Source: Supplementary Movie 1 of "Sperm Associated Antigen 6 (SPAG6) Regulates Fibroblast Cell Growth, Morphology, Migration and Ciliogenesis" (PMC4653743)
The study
The authors isolate mouse embryonic fibroblasts (MEFs) from wild-type embryos and from littermates lacking Spag6, a gene whose protein associates with microtubules and is known from motile cilia and flagella. They compare the two genotypes in culture to test whether the gene has other roles in cells.

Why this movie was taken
It is the wild-type recording of the scratch wound assay; a companion movie shows Spag6-deficient cells. MEFs were grown to a monolayer in a chamber slide, a straight scratch was made with a pipette tip, debris was washed off and normal medium was put back. Single panel, greyscale light microscopy, with no fluorescent marker described. The scratch runs horizontally, with cell sheets above and below it. The printed clock runs from 00:00:00 to 13:39:37 (read as h:min:s), about 10 min per frame; the methods say 12 hours. Printed scale bar 20 µm. The paper does not say whether these MEFs are immortalized or early passage.

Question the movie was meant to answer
How do wild-type MEFs behave after a scratch, and does the width of the cell-free gap change over time?

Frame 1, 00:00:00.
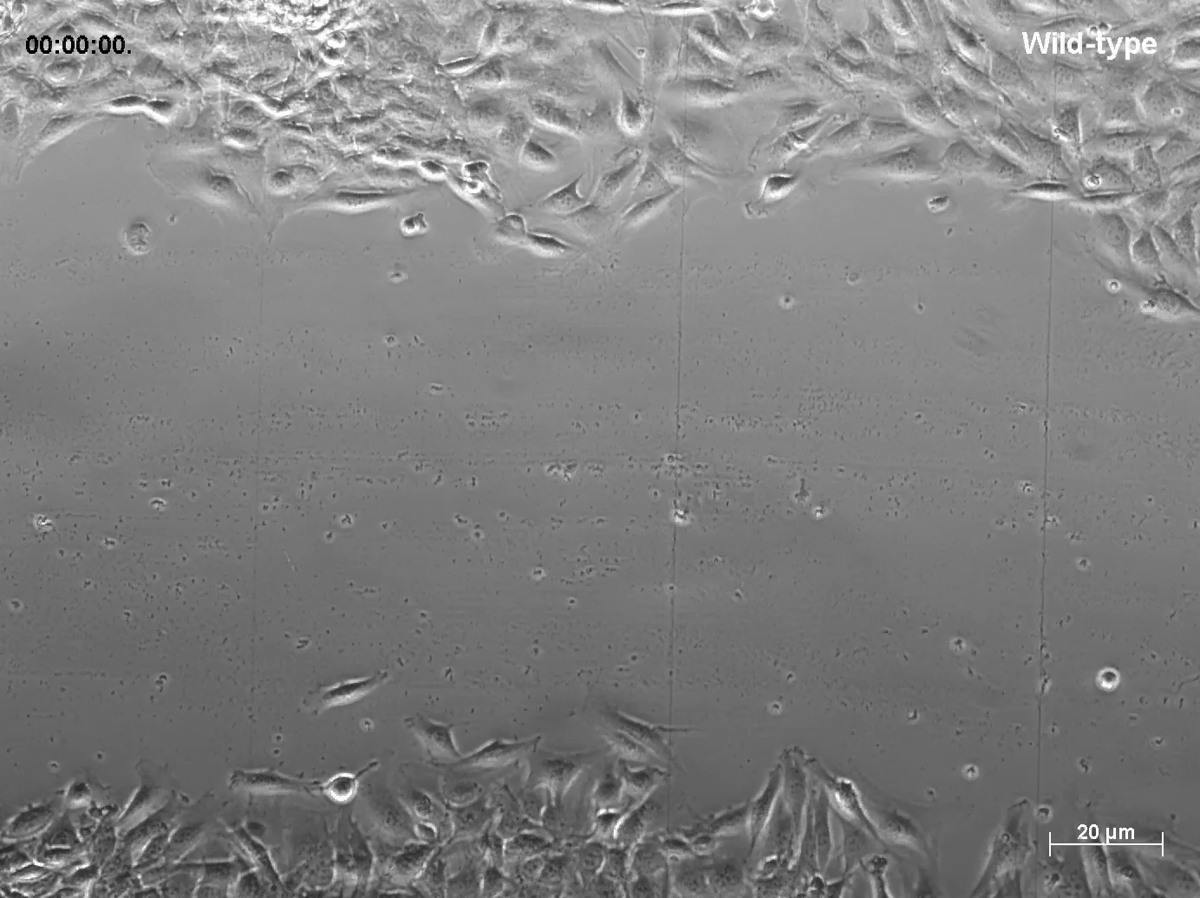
Two sheets of wild-type mouse embryonic fibroblasts face each other across a strip from which a pipette tip has just torn their neighbours. Fibroblasts are mesenchymal cells with weak cell-cell junctions, so they usually enter a wound as loosely connected individuals. In such cells, losing contact on one side and gaining free substrate typically favours Rac- and Arp2/3-driven actin protrusion there. Integrin adhesions anchor the protrusion, myosin II pulls the rear forward, and microtubules help keep the cell polarised. That last step is why a microtubule-associated protein such as Spag6 might matter; this recording sets the normal baseline.

At time zero the wound is open along its whole length and the sheets are still crowded, especially the upper one. The margins are ragged, and most border cells show no common orientation toward the gap, though a few thin lamellae and a group of spindle cells on the lower margin already point into it. One elongated cell lies alone just ahead of the lower sheet, probably a survivor of the scratch. Bright round cells could be dividing, dying or poorly attached.

By the printed scale bar these cells are only some 10–20 µm long, small for MEFs, so relative gap width is safer than absolute distance.

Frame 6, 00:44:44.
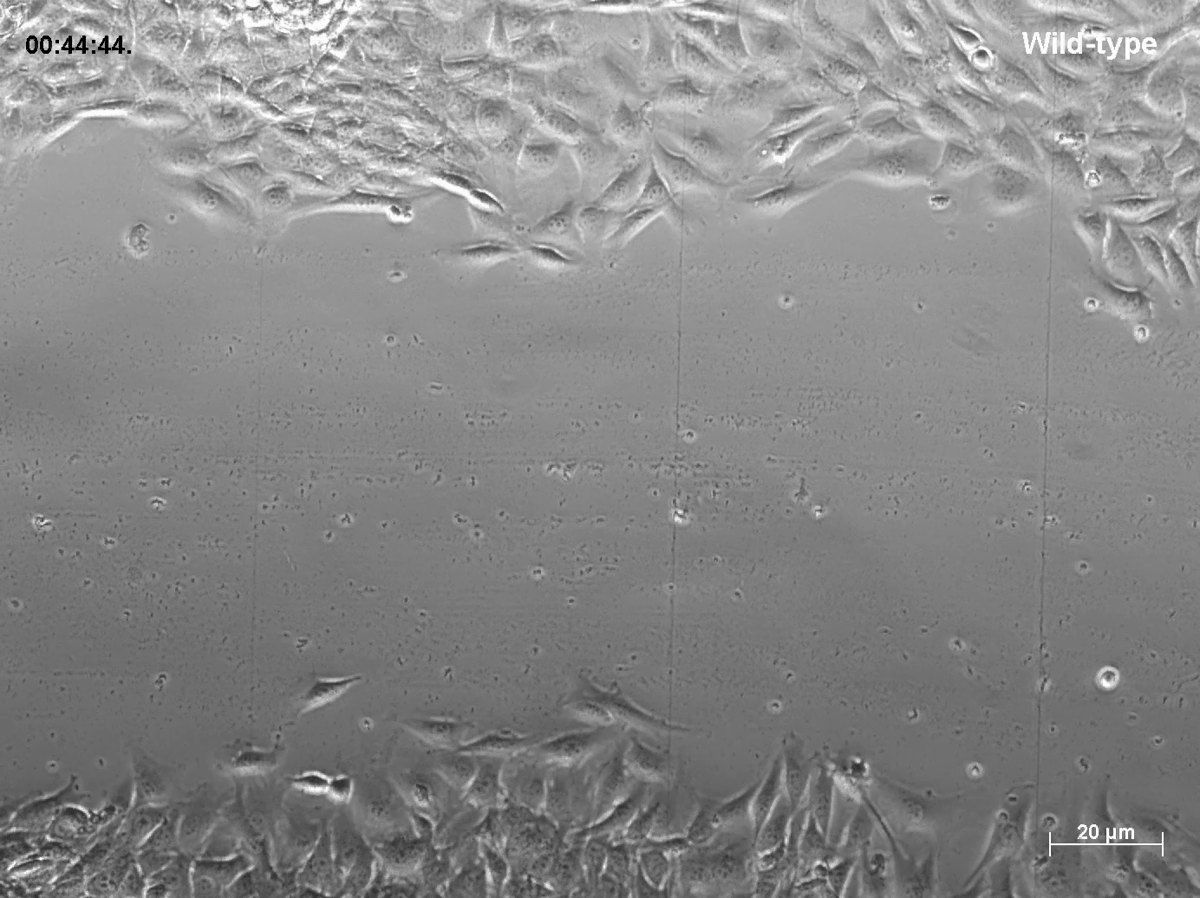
The border fibroblasts are respreading and changing shape, but the sheets have hardly begun to invade. Across these 45 minutes the gap stays almost as wide as before. At the tip of the upper margin, a compact pair of cells stretches into two spindles lying end to end along the edge, and the bright clump behind them flattens and elongates. These cells were probably partly detached or squeezed by the scratch and are now rebuilding adhesions. A few lower-margin cells extend slightly into the gap, while the isolated cell shifts sideways without advancing, so free space alone has not yet given it a persistent inward direction.

One ambiguity is resolved: the bright round cell at the lower edge was in mitosis. It stays round for about 25 minutes, is two round daughters by 34:43, and these are elongating by 44:44. Division therefore adds cells at the margin, so later gap narrowing need not reflect migration alone. The round cell stranded in the gap neither spreads nor divides.

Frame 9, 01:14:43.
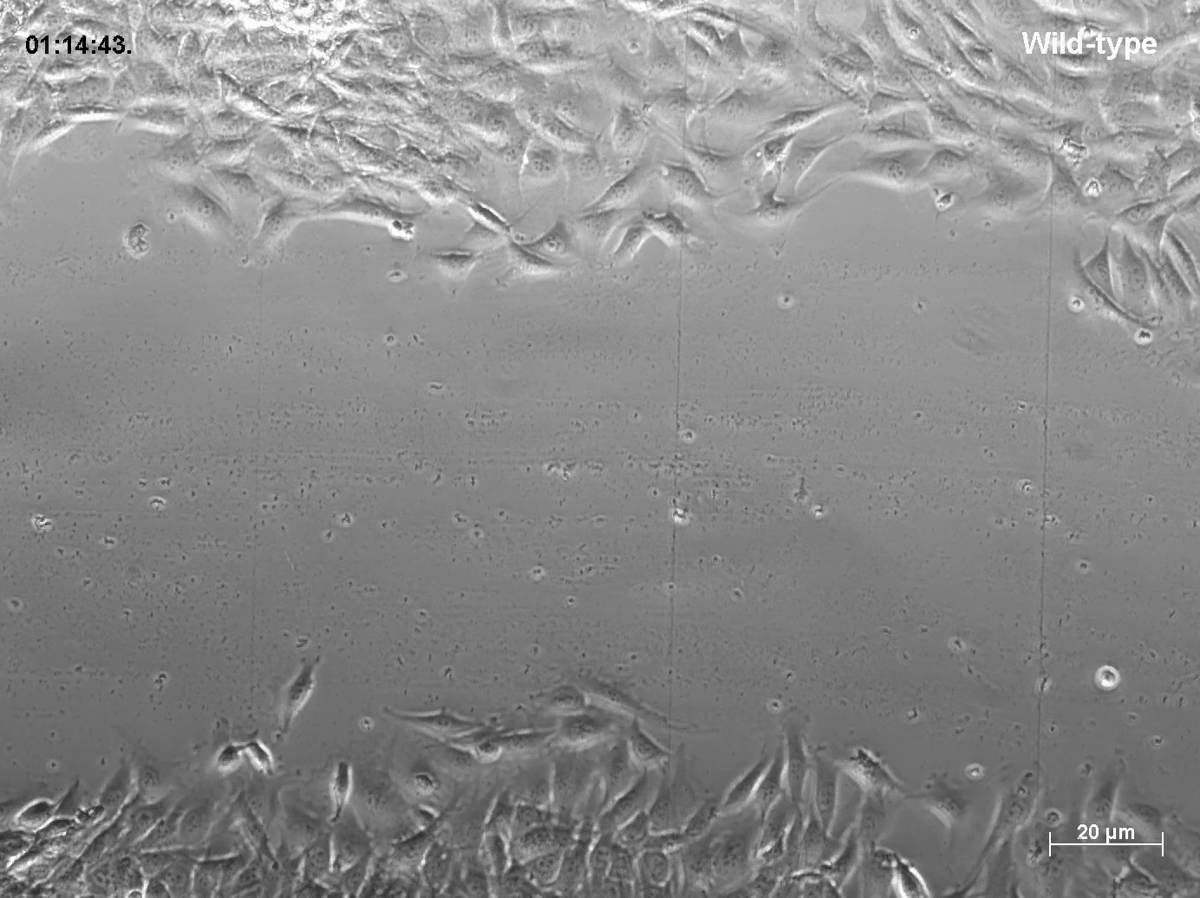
The border fibroblasts are polarising more than they are travelling: cells at both margins remodel their shapes, but the gap is almost as wide as at 44 minutes. On the upper margin, the two end-to-end spindles broaden into angular cells with thin sheets facing the wound, probably as Rac-driven lamellipodia replace the narrow, edge-aligned shape. The isolated cell turns to lie steeply across the gap, with one tip reaching inward and a tail toward the lower sheet. Its body hardly advances, so setting an axis is coming before any persistent movement.

The mitotic daughters separate within about 20 minutes. One moves sideways until it abuts a neighbouring margin cell, while the other first contracts, then elongates toward the wound. Sisters born at the same edge thus take different directions, suggesting that local contacts and adhesion, as well as open space, steer them. Their pulling apart shows active motility soon after division, but has not yet closed any gap.

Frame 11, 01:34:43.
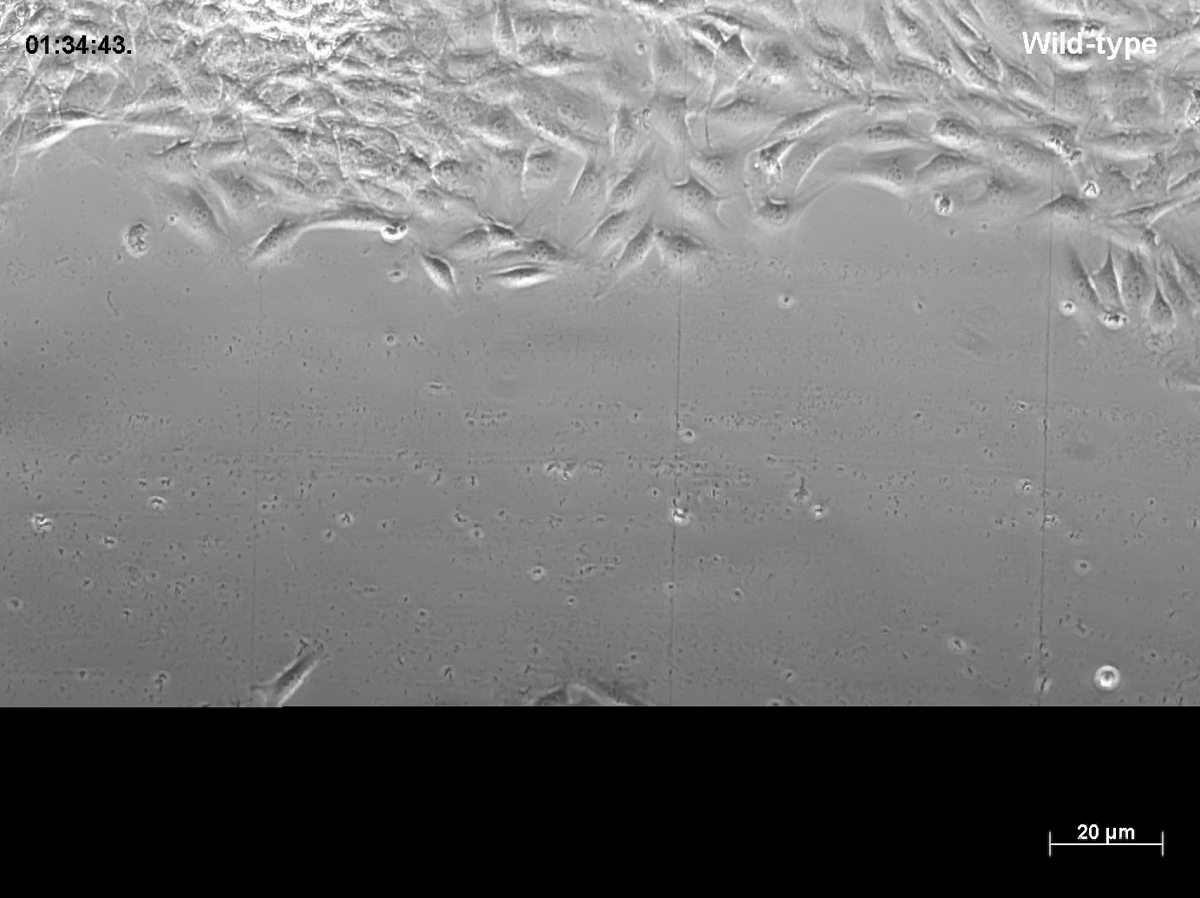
The upper-border fibroblasts are still trying out directions, with protrusion and contraction alternating faster than the sheet advances. Of the two cells that had broadened at its tip, one is now a compact spindle angled into the gap, while the other appears to have narrowed again along the edge. I earlier read their broadening as a replacement of the edge-aligned shape, but it was at least partly transient. Probably, lamellipodia that fail to build stable integrin adhesions are withdrawn by myosin II.

Farther along the margin, the long cell rimming a protruding cluster is no longer stretched across its front, and the neighbouring cells taper separately toward the wound, as expected of loosely coupled fibroblasts. The isolated cell tilts and spreads near its rear, while its leading tip gains little ground.

The upper edge has moved only slightly. Most of the lower sheet is missing from this image, so gap width and the mitotic daughters cannot be assessed.

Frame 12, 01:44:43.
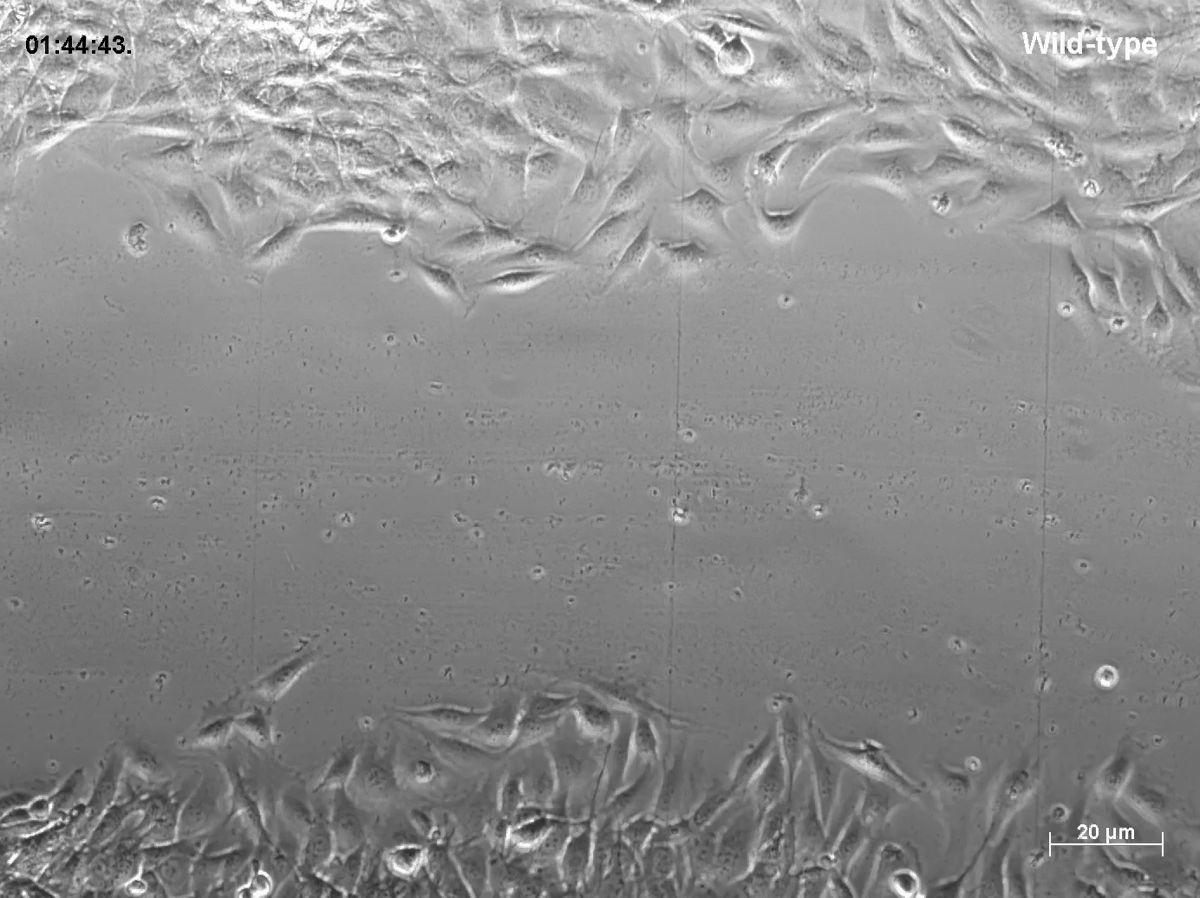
The upper-border fibroblasts are still probing and changing shape, with little net advance in these ten minutes. The spindle angled into the gap at the upper tip sends a thin process farther into the wound while its body moves only slightly, so protrusion leads and traction has yet to follow. Farther along, a compact border cell spreads into a crescent with its two ends drawn out along the edge, probably held by adhesions at both ends and by contractile actin between them.

Well behind this margin, one cell has rounded up, and a few cells inside the lower sheet are rounded too. They are probably entering mitosis, although detachment would look similar; two daughters would settle it.

The lower sheet is back because the image is complete again. Some of its cells converge as tapered spindles toward the wound, others lie along the edge. The isolated cell has barely moved and now has two cells close behind it. The gap remains wide open, but it is about 15% narrower than at the start: slow creeping of both margins has added up even while single cells seemed only to probe. The mitotic daughters cannot be identified with confidence.

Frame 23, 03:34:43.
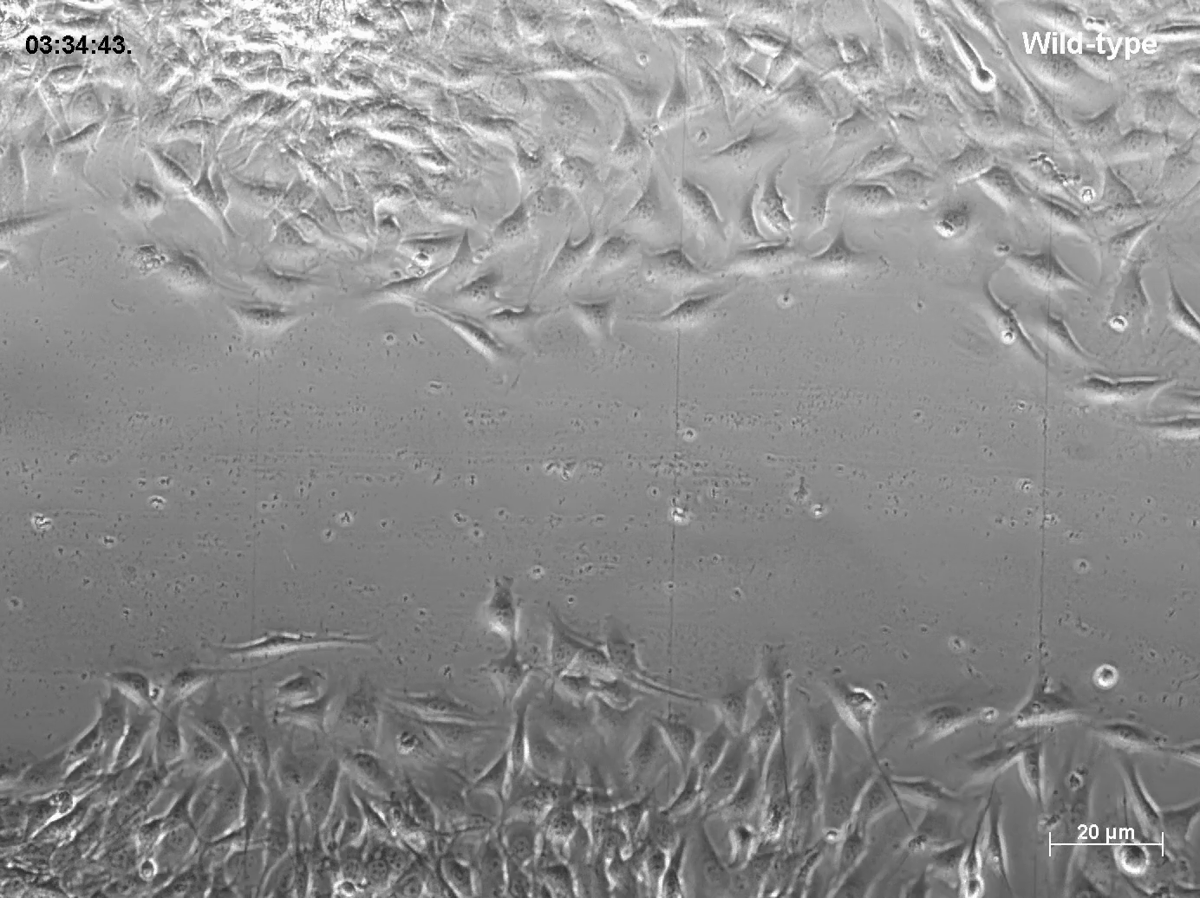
The fibroblasts' slow creep has become an obvious invasion: over 110 minutes both sheets advance and the gap narrows to roughly 60–65% of its starting width, though unevenly. The fronts move only a little faster than in the first 105 minutes, so this is a gradual build-up more than a sudden switch. In the lower sheet, one border cell crawls ahead with a broad front facing the wound and another close behind it. In the upper sheet, spaces open between cells behind the margin, as expected when loosely coupled cells disperse rather than move as a tight sheet. Probably more protrusions now hold their adhesions long enough for traction to move the bodies. The former crescent cell becomes triangular, moves inward modestly and spreads along the edge.

The isolated cell swings parallel to the wound and stretches into a long spindle, gaining little ground, so its earlier inward axis was not the prelude to persistent migration I suggested.

The rounded cell behind the upper margin was mitotic: it forms two bodies by 02:04:43. Rounded cells inside the lower sheet also become pairs by about 02:14, and another rounds up in the leading lower cluster and divides, its daughters now flattening, so proliferation continues alongside migration.

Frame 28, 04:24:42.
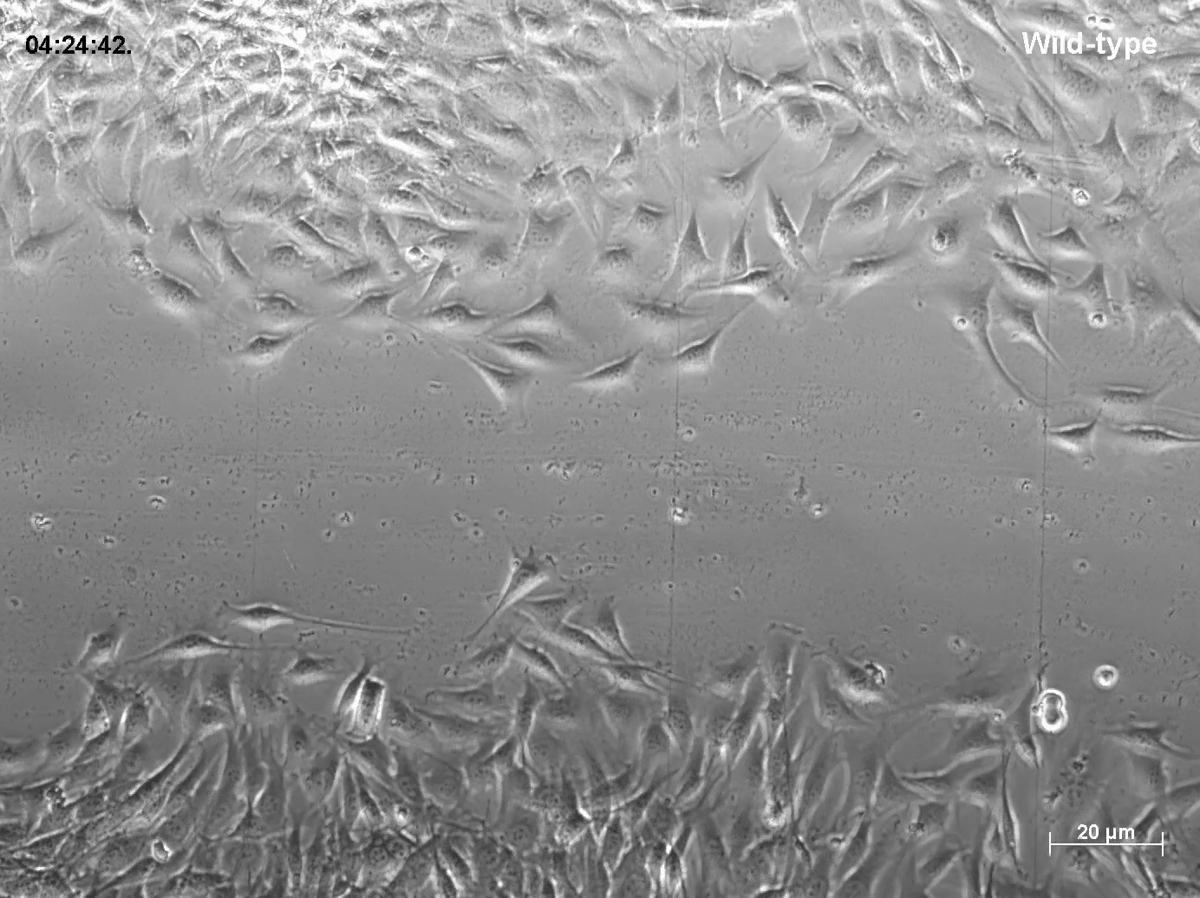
The fibroblasts keep invading from both sides, and the gap narrows further as front cells pull ahead as separate individuals. The leading cell of the lower sheet stretches obliquely, loses contact with its follower by about 04:04 and advances on a branched front, trailing a thin tail. Its rear probably still adheres while the front pulls. Behind it, the clustered cells fan apart. Across the wound, the foremost spindle broadens its front into a triangle and its neighbours crawl inward, opening spaces between them.

The isolated cell is now asymmetric, its body at one end of a long tail, and gains a little ground.

A spread cell on the lower margin rounds up over about 20 minutes and is a two-lobed body at 04:24, consistent with cytokinesis. In contrast, a cell at the forward part of the upper margin rounds at 04:14 but is spread again ten minutes later without visibly dividing. Probably this was a brief contraction, so rounding alone does not identify mitosis.

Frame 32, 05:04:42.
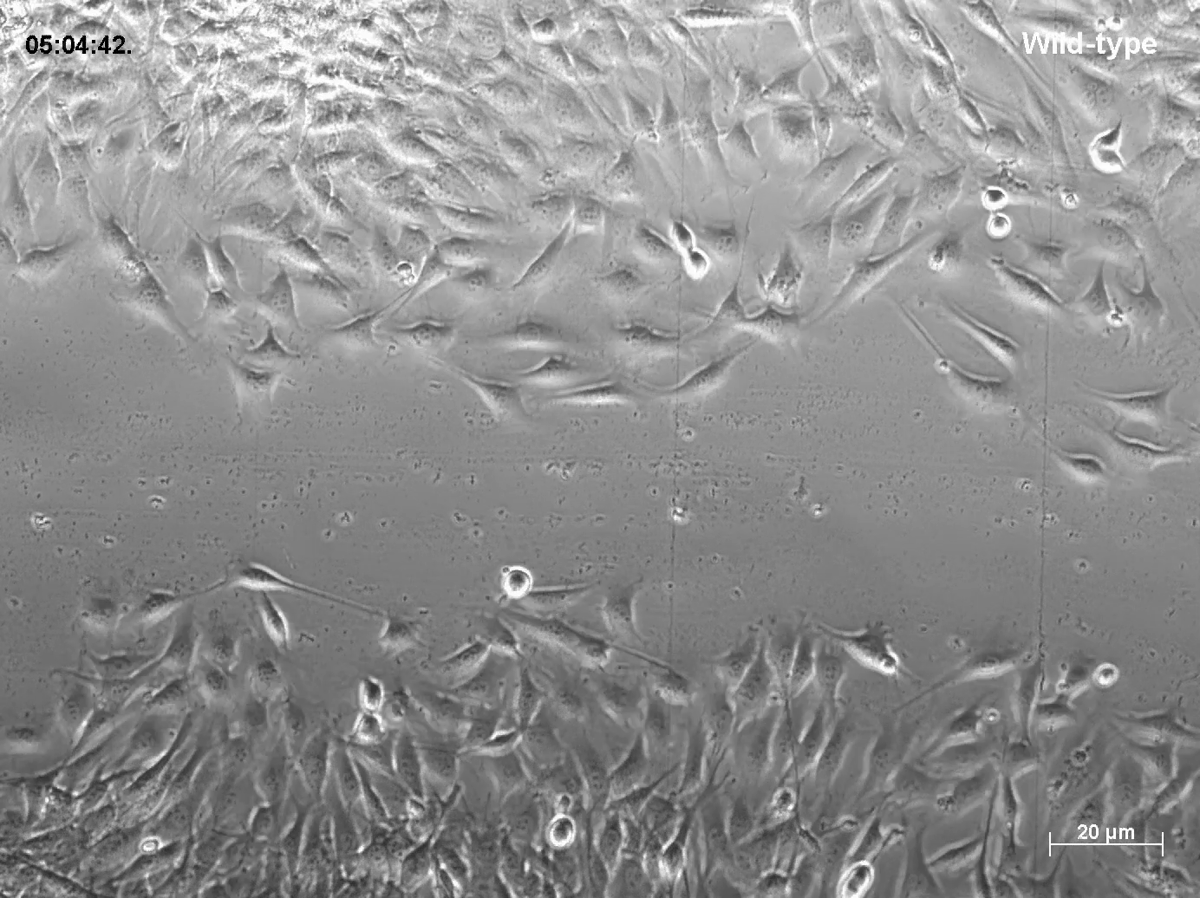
The fibroblasts keep invading while several pause to divide, so individual leaders start and stop even though the gap as a whole shrinks steadily, losing about a fifth of its remaining area in 40 minutes. With many loosely coupled cells along each margin, some advance while others round up. Near the forward part of the upper margin, one cell that had sent a long, thin process into the wound now moves its body inward along roughly the same path. It ends with a broad front and a thin trailing tail, though the far tip of the old process is not kept. This is protrusion finally converted into traction, probably by myosin II pulling the body toward front adhesions. The isolated cell also advances clearly, tail still trailing.

The two-lobed cell on the lower margin was in cytokinesis: its daughters are distinct by 04:34 and then spread. Another lower-sheet cell divides by 04:44, and two upper-sheet cells round up and become paired by 04:54 and 05:04.

The lower sheet's leading cell abandons its branched shape and rounds at 04:54, halting its advance. It is probably entering mitosis, when focal adhesions are normally dismantled to allow rounding (PMC9106588), but daughters must confirm this.

